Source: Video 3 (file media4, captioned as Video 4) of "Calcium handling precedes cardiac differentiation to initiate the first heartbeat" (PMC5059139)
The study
The authors image live mouse embryos, and use channel and exchanger blockers, to study calcium handling and contraction as the heart forms.

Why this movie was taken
To look at calcium in the cardiac crescent at stage 0, the first discernible crescent, which lies beneath the developing head folds. Embryos were wild type; no drug is mentioned. Single panel: Cal-520, a calcium-sensitive dye (rainbow colours, background subtracted using a resting phase), over transmitted-light DIC (grey). One confocal optical section, 20x objective; the overlying yolk sac endoderm was dissected away for imaging. Stated acquisition about 10 frames per second; printed clock 0 to 35 s over 299 frames (about 0.12 s per frame). Printed scale bar 100 µm. Structures are not labelled.

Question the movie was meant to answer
Is there calcium activity in the crescent at this stage, and if so, where, when and in what pattern?

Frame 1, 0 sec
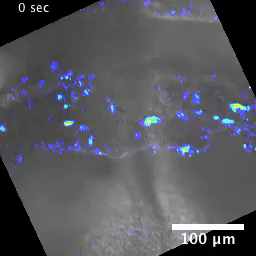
The cardiac crescent is a sheet of mesoderm beneath the head folds whose cells are becoming the first heart muscle; its two lateral wings meet at the midline and later form the heart tube. In mature heart muscle, an action potential opens L-type calcium channels, the sarcoplasmic reticulum releases more calcium, myofilaments contract, and pumps and the sodium-calcium exchanger clear the ion. Gap junctions spread excitation, so the cells fire together. At stage 0 this machinery is still being assembled, and the movie asks whether calcium already rises before there is an organised beat, and whether cells act alone or as a group.

At the start, Cal-520 reports raised calcium in scattered patches, many about the size of one cell or a few (roughly 10 to 25 µm), in both wings, with one strong patch near the midline. Neighbouring tissue stays near its resting level, so no front or crescent-wide rise is present at this instant. That would fit cells acting independently, but a single frame cannot separate a brief transient from a cell that is persistently calcium-loaded, dying or heavily dye-loaded. Weak speckle, also present outside the presumed crescent, may be residue of the background subtraction. The true test is which patches switch on and off.

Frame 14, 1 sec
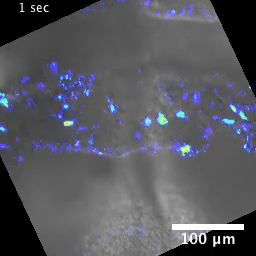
Individual crescent cells are raising and clearing calcium on their own schedules, within about a second. In one wing, an elongated cell dims gradually and then jumps back above its starting level in roughly a quarter of a second. That fast rise after a slower fall is what a brief influx or store release followed by pumping would give, and it argues against a dying or merely dye-loaded cell. Another cell or small group, at that wing's lateral limit, switches on from rest while its surroundings stay quiet. Near the midline, the first active patch fades as the area just beside it lights up. This could be local coupling or coincidence; one pair cannot decide.

In the opposite wing, some cells brighten while others dim, so no common beat or wave crosses the crescent. Excitation is probably not yet coupled widely. The strong patch on the crescent's posterior edge climbs slowly through the whole interval without any fast rise or fall. Slow calcium loading would explain this, but a dye-loaded or dying cell remains possible. Dye alone cannot identify the calcium's source.

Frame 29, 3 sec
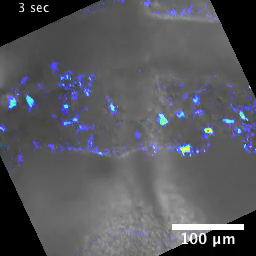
Crescent cells are now firing repeatedly, though separately, and at the lateral limit of one wing activity appears in neighbouring patches in turn. The elongated cell followed earlier clears its calcium in under half a second, rests, and peaks again about 1.4 s after its last peak, then falls almost to rest. Such repetition is compatible with a cell-autonomous oscillator, driven perhaps by spontaneous membrane depolarisation or cyclic store release, but a few peaks do not establish a rhythm.

At that wing's edge, calcium rises in three adjacent patches in turn, from lateral to medial, over about 35 µm in little more than a second; the outermost fades as the second peaks. Electrical conduction in mature heart is far faster, so if this is real spread it is probably slow and local, through a diffusing messenger or weak coupling; staggered independent firing also remains possible.

In the opposite wing, one cell ignites from near rest and becomes very bright while another goes quiet. One patch beside the midline peaks and has only begun to fall by the end. Still no crescent-wide wave or visible contraction accompanies these transients.

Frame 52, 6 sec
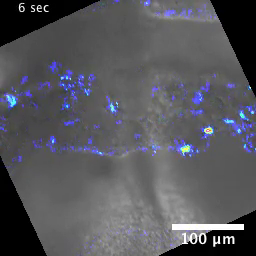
Crescent cells keep firing asynchronously, and some hold calcium high for seconds while others clear it at once. The patch beside the midline, which stayed high at first, falls steadily to near rest over about two seconds. Its high phase is much longer than the elongated cell's brief transients, so release and removal are probably not yet uniform between cells.

At the opposite wing's lateral limit, the medial neighbour clears within about a second while the outermost patch stays high. A third patch, about 25 µm further medial, flares briefly as that neighbour fades. In the midline patch's wing, one patch dims while another about 25 µm away brightens for a second or more. These handovers fit weak local coupling, but with so many independently active cells, chance remains plausible.

Two intense patches in that wing now hold nearly constant. One is the cell that ignited from rest just before; it completes its rise early in this interval and stays at that level for more than two seconds. Constant dye loading cannot produce such a rise, so prolonged influx or release is more likely, though injury could also sustain it. The other, on the posterior edge, has not switched on or off, so a dying or dye-loaded cell remains possible there. The tissue shows no visible contraction, and no wave joins the wings.

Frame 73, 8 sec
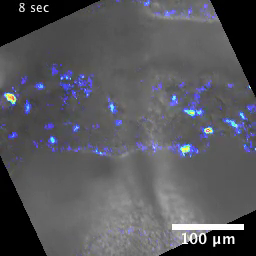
Crescent cells keep firing on independent schedules, and the outermost patch at one wing's lateral limit, which had stayed high, now cycles too. Its calcium falls for under a second, partly recovers, then jumps in about a third of a second well above its earlier level. The larger second rise could mean that stores refilled or channels recovered during the dip, though the dye cannot tell which.

An elongated cell about 25 µm medial ignites just after this jump, as local spread would predict. But a patch about 40 µm away was already rising beforehand, and other cells in that wing switch on at staggered times in no lateral-to-medial order. This weakens the directional spread I suggested earlier.

In the opposite wing, one patch flares and fades as another about 20 µm away brightens and stays high for about a second; a patch nearer the midline then lights. The two intense patches remain steady. No crescent-wide wave or visible contraction appears.

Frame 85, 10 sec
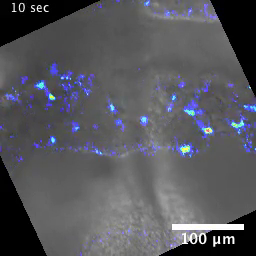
Crescent cells still switch calcium on and off separately, and even close neighbours clear it on different schedules. The outermost patch at one wing's lateral limit holds near its peak for most of a second, then falls almost to rest within about half a second. A sustained release or influx that shuts off, leaving pumps and exchangers to clear the ion, would explain this shape. The elongated cell beside it fades over about a second while the outermost patch is still high, so any coupling between them is too weak to keep both elevated.

Further medial, one patch rises slowly, while another about 20 µm away fires from rest in about half a second. Local spread between these two remains possible. Near the midline, a quiet patch ignites within about a quarter of a second with no continuous path of activity leading to it, favouring independent firing.

In the opposite wing, lateral patches brighten while the two intense ones stay steady. No crescent-wide wave or visible contraction appears.

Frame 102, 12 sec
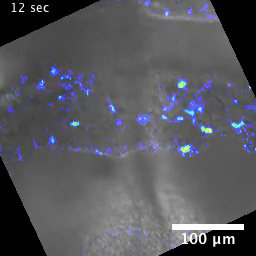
Crescent cells remain asynchronous, and the wing with the two intense patches now recruits more of its medial cells, each with its own time course. One cell or small group near that wing's anterior edge climbs in small steps over about a second and is at its brightest now. In the opposite wing, by contrast, one patch dips, jumps to a high level within about half a second and stays there, while another loses most of its calcium in a similar time. Such differences probably reflect uneven amounts of channels, stores and pumps in still-differentiating cells.

Nearer the midline, a patch rises and clears within about a second, and as it fades two others about 20 µm apart light almost together. Local coupling could explain this, but one was already faintly active, so coincidence remains possible. The midline patch holds its calcium for over a second before falling.

One intense patch dips slightly as its medial side brightens, so it may not be entirely inert. Still no crescent-wide wave or visible contraction appears.

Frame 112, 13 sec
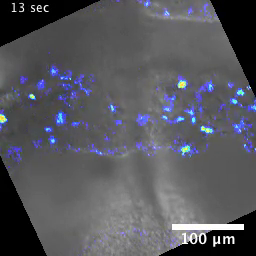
Crescent cells in both wings start several new transients, and in one wing three of them begin almost together although the cells are far apart. At that wing's lateral limit, a site about 30 µm posterior to the patch that cleared earlier rises from near rest to very high calcium within about half a second; it is probably a different cell. A small cell and a more medial group, each about 50 µm from the next, turn on in the same half second. Cells between them stay quiet, so a calcium wave through the tissue is unlikely. Chance overlap or electrical spread through silent cells remains possible. The medial group's calcium then spreads across it as a neighbour about 20 µm away fades, while another nearby patch had begun climbing earlier.

In the opposite wing, two lateral patches about 15 µm apart light in close succession as a third, more posterior, dims. The stepwise-climbing anterior cell rises further, then begins to ease. Clearing cells alongside igniting ones still argue against a common beat, and no contraction is visible.

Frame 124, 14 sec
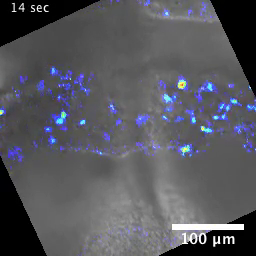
Crescent cells that started together do not stay together: the three near-simultaneous transients of the previous interval now end separately. In that wing, the small cell loses nearly all its calcium within about half a second and the patch at the lateral limit clears too, while the medial group stays high. A shared trigger remains possible, but calcium removal appears to be set cell by cell.

Activity also appears beside cells that are, or have just been, active. Just anterior to the fading lateral patch, a spot about 10 µm away lights. Beside the sustained medial group, another spot rises over about half a second. These delays fit slow local coupling, or separate release sites within one cell, since cell borders cannot be resolved. A small cell further medial then lights from near rest.

In the opposite wing, the stepwise-climbing anterior cell loses about a third or more of its calcium signal, then climbs back to its former peak within about half a second, so release or influx restarts before removal is complete. A lateral patch clears as several cells further medial light. The more anterior intense patch slowly loses its lateral part while its medial part holds, so it is not static and may be two cells or compartments. No crescent-wide wave or visible contraction appears.

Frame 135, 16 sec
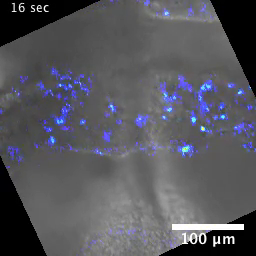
Crescent cells that had accumulated calcium now clear it, and in both wings more patches fade than ignite. Near the anterior edge of the wing with the two intense patches, probably the same cell that climbed in steps, dipped and recovered stays high for a few tenths of a second, then declines to a low level within about half a second. Just before it starts to fall, a neighbour about 30 µm toward the midline jumps from moderate to very high calcium, and the two then clear within about a third of a second of each other. Removal by pumps and exchangers can evidently be fast here, so longer high phases elsewhere probably reflect continued influx or release. The close timing of this pair fits weak coupling, but chance remains possible.

Further lateral, a faint rise extends posteriorly over about 30 µm, perhaps along one elongated cell or a chain of cells. Beside the more anterior intense patch, the lateral part fades while the core stays high, suggesting separate cells or compartments.

In the opposite wing, the spot at the lateral limit clears quickly and the medial group fades more slowly. This partial quieting has no common timing, and no visible contraction accompanies it.

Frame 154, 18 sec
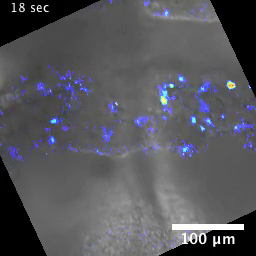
Crescent cells resume strong firing: three cells across both wings ignite within about half a second, then clear calcium at different rates. Two lie in the wing with the two intense patches, about 30 µm apart, and the third is in the opposite wing. The third loses most of its calcium in under half a second and the anterior cell of the pair in about 0.7 s, but at the medial site calcium shifts a few micrometres and is still high after a second. With quiet tissue between the wings, chance overlap is likely, though electrical spread cannot be excluded.

The anterior member of the pair lies within about 10 µm of the stepwise-climbing cell, so it may be part of that cell or a touching neighbour; the medial member is probably the neighbour that flared before. The medial site again rises second, here by only about 0.2 s. A repeated order is what weak coupling would give, but two occasions are too few to exclude chance. At this wing's lateral limit, a cell climbs over about a second as a neighbour about 15 µm away clears.

Both intense patches now dim, the more anterior one clearly, so the posterior-edge patch is less likely to be constantly dye-loaded too. No crescent-wide wave or visible contraction appears.

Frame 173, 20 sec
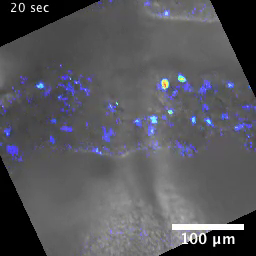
Crescent cells still fire on separate schedules, but activity in one wing's medial part now appears on both sides of a group that is clearing its calcium. This group falls from high calcium to near rest within about a second. Toward the end of that fall, a cell about 20 µm anterior starts to rise, becoming the most strongly active in the field within about a second. A patch about 25 µm lateral to that cell, at the anterior edge, strengthens over the same last half second, so these two neighbours peak together. A small cell about 20 µm posterior to the clearing group lights in about a third of a second and stays high. Outward spread by a slow messenger or weak coupling could produce this, but so could chance among many oscillators. Closer to the midline, one patch rises and a neighbour about 15 µm anterior follows.

At the same wing's lateral limit, a strongly active cell stays high for about a second, then loses most of its calcium in somewhat over half a second. Two cells between them barely change.

In the opposite wing, a small patch flares and fades within one to two seconds, while two lateral patches brighten and two further medial dim. No wave joins the wings, and no contraction is visible.

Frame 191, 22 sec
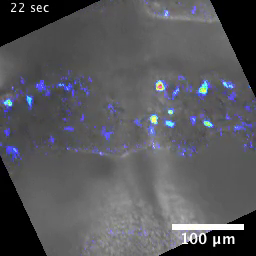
Crescent cells keep handing activity to new sites without a common beat, and calcium can reappear almost where it was just removed. In the wing where the strongest cell fired, that cell loses nearly all its calcium within about 0.7 s. About half a second later, a site only 7-8 µm closer to the midline starts to rise and peaks by the end. This could be the same cell refiring from another compartment or a touching neighbour; cell borders cannot decide. In the last third of a second a larger patch, about 60 µm further lateral along the same anterior edge, also jumps from low to high calcium, while a more posterior cell flares. Quiet tissue lies between these sites, so a spreading wave is unlikely.

About 50 µm posterior to the restarted site, another medial patch stays high for more than a second while a small cell beside it also holds. A new patch about 20 µm from both then switches on within a third of a second and keeps climbing, so weak local coupling remains possible.

In the opposite wing, a cell clears, an elongated one about 25 µm away rises over about 0.7 s, and a third about 30 µm further lateral ignites about a second after that rise began. This medial-to-lateral order, with little signal between the cells, could be slow coupling or chance. No crescent-wide wave or visible contraction appears.

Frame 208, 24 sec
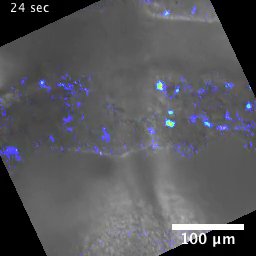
Crescent cells keep clearing and refiring calcium independently, and the medial-to-lateral sequence I described in one wing does not continue as a relay. There, the elongated cell fades to near rest in about half a second, while its lateral neighbour stays high for roughly a second and then loses most of its calcium within about 0.4 s. As that loss begins, a site about 30 µm medial to the now-quiet elongated cell rises, peaks and largely clears within about a second. Activity reappearing on the medial side fits independent oscillators better than a travelling signal.

In the opposite wing, the large patch that had just jumped along the anterior edge peaks and clears within about a second. The site beside the earlier strongest cell loses most of its signal over a similar time but then climbs steeply again, so influx or release can restart soon after removal, before full rest. The two had been high together yet only one refires, which again argues against a shared rhythm. Further posterior, one medial patch clears over about a second while the one 20 µm away strengthens and a small cell beside them barely changes; weak coupling there remains possible but selective. No crescent-wide wave or visible contraction appears.

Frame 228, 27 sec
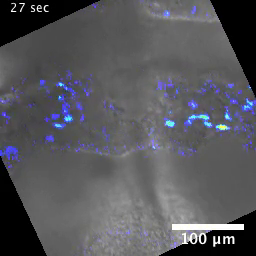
Crescent cells in one wing now sustain raised calcium as a local cluster, the clearest sign so far of neighbours being active together, though each still keeps its own time course. In the lateral part of the wing holding the earlier strongest cell, one patch is already active. An elongated cell or chain about 15 µm away and a patch about 20 µm lateral then climb gradually over about 1.5 s. A fourth rises more steeply, peaks while those two are still climbing, and fades within about a second. Weak coupling would explain this spread; overlapping oscillators remain possible. Meanwhile, the site that had restarted beside the earlier strongest cell climbs further, then clears within about 0.7 s.

In the opposite wing, two patches about 15 µm apart rise within about a third of a second of each other; one clears within about 0.7 s while the other lasts over a second. A third strengthens later, and two spots light anteriorly in turn, but the farther was already faintly active. Removal therefore still differs cell by cell, without a crescent-wide wave or visible contraction.

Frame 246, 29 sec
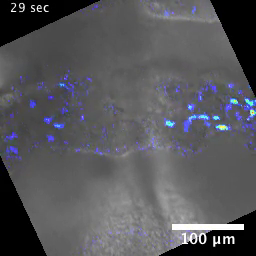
Crescent cells in one wing, probably that of the recent cluster, now hold calcium high together for about two seconds, while the opposite wing partly quiets, so the wings are not sharing a rhythm. In the active wing, the elongated cell or chain and a strong lateral neighbour barely fall, which suggests continued influx or release rather than single brief transients. Beside them, one patch dims as a small site about 13 µm away lights.

Further lateral, one patch clears within about half a second while a cell about 20 µm anterior ignites and stays strong; a site beside it flares for under a second. About a second later, another cell about 30 µm away at the lateral limit rises steeply. Weak coupling could produce this order, but intervening tissue was already active, so it is not a clean relay.

In the opposite wing, one of the pair that lit together clears over about a second while the other, about 15 µm away, stays high. A lateral cell ignites alone, favouring independent firing. No crescent-wide wave or visible contraction appears.

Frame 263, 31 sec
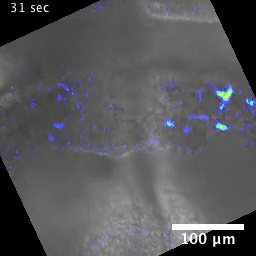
Crescent cells in the active wing now end their shared high-calcium phase separately, while one neighbouring site recruits a larger territory. The elongated cell or chain slowly loses much of its calcium and the small site at its lateral end clears within about a second, but the strong lateral neighbour stays high. Raised calcium in neighbours therefore does not commit them to finishing together.

More anteriorly, an active patch fades over about half a second as two spots about 12 µm away brighten. One of these strengthens along its length for about a second, then calcium spreads medially in roughly a third of a second, leaving a branched region about 25 µm wide. Release travelling through one irregular cell, or weak coupling into a touching cell, could explain this; cell borders cannot decide.

In the opposite wing, one cell ignites within about a third of a second and largely clears in the next second, while far lateral patches fade, again favouring independent firing. No crescent-wide wave or visible contraction appears.

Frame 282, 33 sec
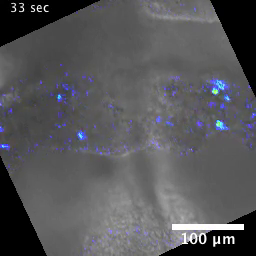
Crescent cells in the active wing now split up the branched calcium region, showing that its parts clear and restart separately. It stays high for about a second, then its medial arm clears while its lateral core peaks and falls about half a second later. As the arm fades, an elongated site about 15 µm anterior strengthens over about a second, and a compact spot then reignites almost where the arm was. Separate cells, or compartments with their own release and recovery, fit this better than one uniformly active cell. Weak coupling could account for the anterior site.

The strong lateral neighbour, active for about seven seconds, also changes hands. At the start an area about 7 µm anterior and medial jumps to high calcium within about a third of a second, while the original part loses about half its signal over the next second. The prolonged elevation therefore involves at least two touching cells or compartments, each probably sustained by continued influx or release. The elongated cell or chain clears fully. Nearer the midline, one patch fades as a site about 16 µm medial lights.

In the opposite wing, two cells about 60 µm apart ignite roughly a second apart, and a far lateral one fires later, with no connecting wave. No visible contraction accompanies this activity.

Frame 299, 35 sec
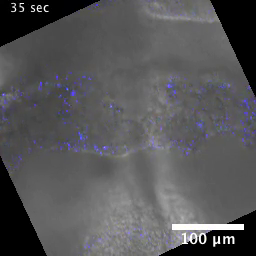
Crescent cells in both wings clear their calcium with almost no new firing, so the movie ends in its first crescent-wide lull. In the active wing, the compact spot and its small lateral neighbour clear within about a third of a second. The elongated anterior site fades mostly over the first 0.7 s or so, while the more posterior strong patch, probably the long-lasting lateral neighbour, needs nearly two. In the opposite wing, one patch ebbs over more than a second, and a far lateral site flares and fades in under a second. These staggered declines fit separate removal, not one shared shut-off.

The lull may not be a change in the cells' behaviour. Weak residue outside the crescent also declines over the later part of the movie and is lowest here, which suggests that the subtracted resting reference was taken at or near the end. In an earlier protocol for mouse embryos, one resting-phase frame is subtracted from the whole series [PMC4285868]. If the same was done here, any steady signal disappears at this point by construction, and rest means that baseline, not absent calcium.

The quiet ending therefore says nothing about dye-loaded or dying cells; the switching of individual patches does. Overall, activity is scattered and mostly asynchronous, with weak local coupling unproven and no visible contraction.

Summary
Cells in the stage 0 cardiac crescent raise and clear calcium without a common beat. Cal-520 shows scattered patches in both wings and near the midline from 0 s, many the size of one or a few cells. One cell peaks at about 1.5 and 3 s and then stays quiet, and most sites rise strongly only once, so recurrence is clear for the tissue but sparse for each cell. Durations vary widely: some transients last about half a second (17 s), many last one to three seconds, several stay high for about four to seven (for example 22-29 s and 25-32 s), and one cell that ignites at about 3 s stays high for about eleven. Influx or store release probably drives the rises, and pumps and the sodium-calcium exchanger the falls, but the dye cannot identify them. At 27-31 s neighbours in one wing stay high together for about two seconds, then clear separately. Both wings are quiet by 35 s. No crescent-wide wave or contraction is visible. In mature myocardium, gap junctions synchronise cells; here such coupling is apparently absent, weak or not yet effective.

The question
The movie clearly shows calcium activity at this stage: compare the changing patches at 0, 10, 16 and 27 s. It occurs in both wings and near the midline, with more strong events in one wing than the other, and continues for most of the recording. The pattern is a mosaic of mostly asynchronous transients rather than a tissue-wide wave. By contrast, another recording from the same study, whose field resembles its beating stage 1 embryo, lights the whole crescent about every 0.7 s. Here the transmitted-light image shows no comparable rhythm and the tissue hardly moves, so these transients occur without detectable contraction. The answer is partial on finer points: cell borders, cardiac identity and channel source are not visible, and one optical section may miss cells. Neighbours within 30 µm do not start together more often than randomly reassigned start times would give, but there are too few events to exclude weak local coupling. Overall activity in the two wings fluctuates together weakly, which one short movie cannot interpret. The subtracted reference was probably taken near the end, so the quiet ending is partly built in and does not rule out dye-loaded or dying cells.

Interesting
1. Transients last from about half a second to about eleven. Cells may differ in maturity or in their balance of influx, release and removal. The variation is clear, its cause a guess. Imaging with a membrane marker and a differentiation reporter, then blocking L-type channels, the exchanger or store release separately, would test this.

2. Neighbours were active together at 27-31 s but cleared separately. This could be emerging coupling that shares initiation but not recovery. Confidence is low, because independent oscillators also overlap. Compare paired onsets with time-shuffled data in longer recordings, then block gap junctions or stimulate one cell.

3. One strong patch at the posterior edge of a wing stays high from 0 s to about 16 s, then fades slowly over several seconds, while tissue displacement stays below about half a micrometre. It lacks the fast rises and falls seen elsewhere. It may be a cell with sustained calcium entry, a dying cell, or one that slowly leaves focus or loses dye. Confidence is low. Unsubtracted data, a calcium-insensitive reference dye and a death marker would distinguish these.

